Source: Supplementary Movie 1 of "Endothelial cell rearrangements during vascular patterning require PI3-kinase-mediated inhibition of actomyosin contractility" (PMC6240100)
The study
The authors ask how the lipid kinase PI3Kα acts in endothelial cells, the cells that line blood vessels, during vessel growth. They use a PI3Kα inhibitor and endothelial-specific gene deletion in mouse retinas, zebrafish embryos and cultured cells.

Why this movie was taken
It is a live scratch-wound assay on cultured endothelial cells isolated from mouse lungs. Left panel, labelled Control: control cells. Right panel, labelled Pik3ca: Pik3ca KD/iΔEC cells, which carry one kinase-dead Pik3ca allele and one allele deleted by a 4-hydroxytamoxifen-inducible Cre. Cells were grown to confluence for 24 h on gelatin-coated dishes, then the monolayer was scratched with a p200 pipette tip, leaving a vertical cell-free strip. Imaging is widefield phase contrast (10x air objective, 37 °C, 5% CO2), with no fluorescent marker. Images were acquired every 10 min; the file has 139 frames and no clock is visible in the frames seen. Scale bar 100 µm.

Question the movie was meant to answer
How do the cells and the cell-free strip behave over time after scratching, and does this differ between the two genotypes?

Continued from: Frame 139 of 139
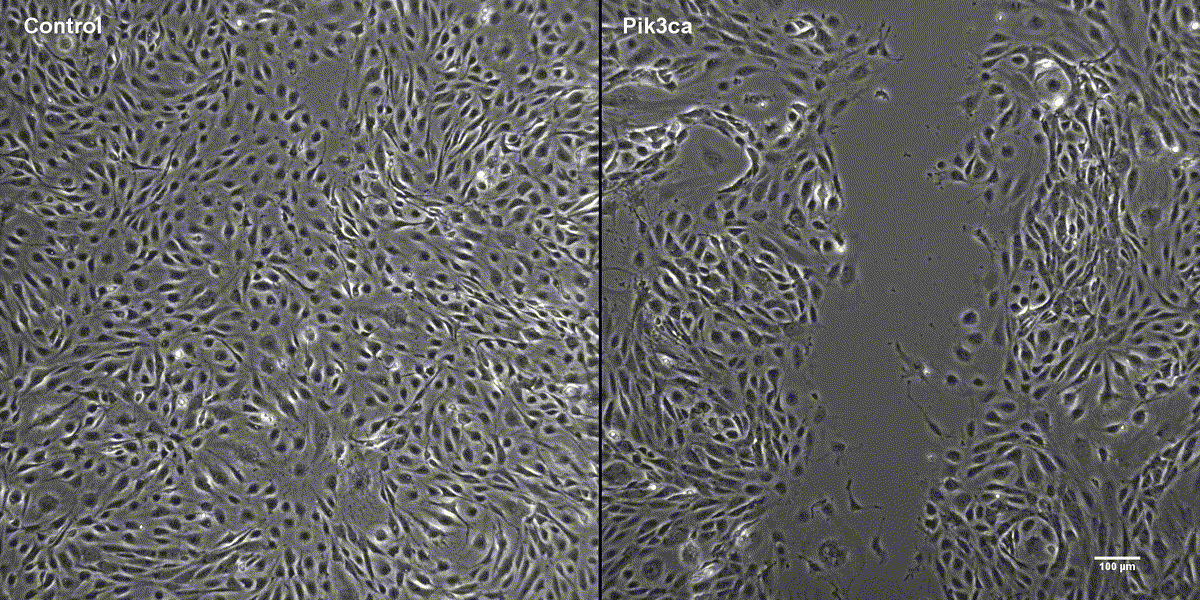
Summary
Scratching opens a free edge, and the endothelial cells answer with collective migration: border cells crawl onto bare matrix and followers, probably coupled by junctions, fill in behind. Control closure starts at once at about 13 µm/h, then accelerates to about 25 µm/h between 9 and 14 h, with streams slanting toward the strip and loosely spaced border cells. Control leaders from opposite sides meet at about 15 h. By 16 h they form a bridge several cells wide. The remaining pockets close by side advance and by filling from the bridge; the lower one is covered by about 20–21 h, and a small upper pocket remains at 23 h.

Mutant cells start about 1.5 h late, nearly match the control pace from 3 to 6 h, but do not accelerate when the control does. They close steadily at about 10 µm/h to 16 h, then at about 16 µm/h. Mutant migration is therefore delayed and slowed rather than stopped. Mutant cells keep rearranging, protruding and dividing, including ahead of the border. PI3Kα probably supports rapid, sustained displacement; its molecular role is not visible here.

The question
The movie clearly shows different behaviour in this pair of fields. Control cells narrow a roughly 440 µm strip (frame 1) to about 220 µm (frame 70), bridge it (frames 92–97) and nearly close it (frame 139). Mutant cells start about 500 µm apart, stand roughly 400 µm apart at frame 70, and at frame 139 leave about 230 µm on average, near 300 µm at the widest. The wider starting gap cannot explain this, because mutant edge advance is also smaller, mostly through a late start and a missing acceleration.

It answers the causal question only partly. There is one field per genotype, the mutant sheet starts sparser, and phase contrast shows neither PIP3, junctions nor contractility. Weak protrusion is one candidate, since p110α is needed for Rac1 activation and migration in H2S-stimulated HUVECs [PMC3436785]; poor rear release or junction turnover are others.

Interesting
1. Mutant forward cells move without a steady heading. The lower-right scout advances, slides back about 40 µm (frames 88–108) and returns, while the isolated cell below the left border crawls about 85 µm, mostly along the strip (frames 97–117). Competing processes or lost guidance from neighbours could explain this. The paths are clear in two cells; the cause is a guess. Track many forward cells of both genotypes, label actin, phospho-myosin light chain and paxillin, then test partial ROCK or myosin inhibition or activation.

2. Mutant cells divide at and ahead of the wound edge: one left-hand forward cell around frames 96–100, a right-margin cell at 114–118, the scout at 121–124 and the isolated cell at 125–128. Low PI3Kα activity therefore spares division at the front, and division may help occupy bare matrix. The divisions are well supported, but rates are unknown. Track a nuclear reporter with EdU, and repeat with division blocked and density matched.

3. A very large, flat cell in the upper left mutant sheet drifts only about 90 µm in 23 h and enlarges, while slender neighbours curve around it. It may be polyploid or senescent and obstruct collective flow. Large flat cells also occur in the control, so any link to genotype is uncertain. Measure DNA content and senescence markers in both genotypes, check Cre recombination, and ablate single large cells.

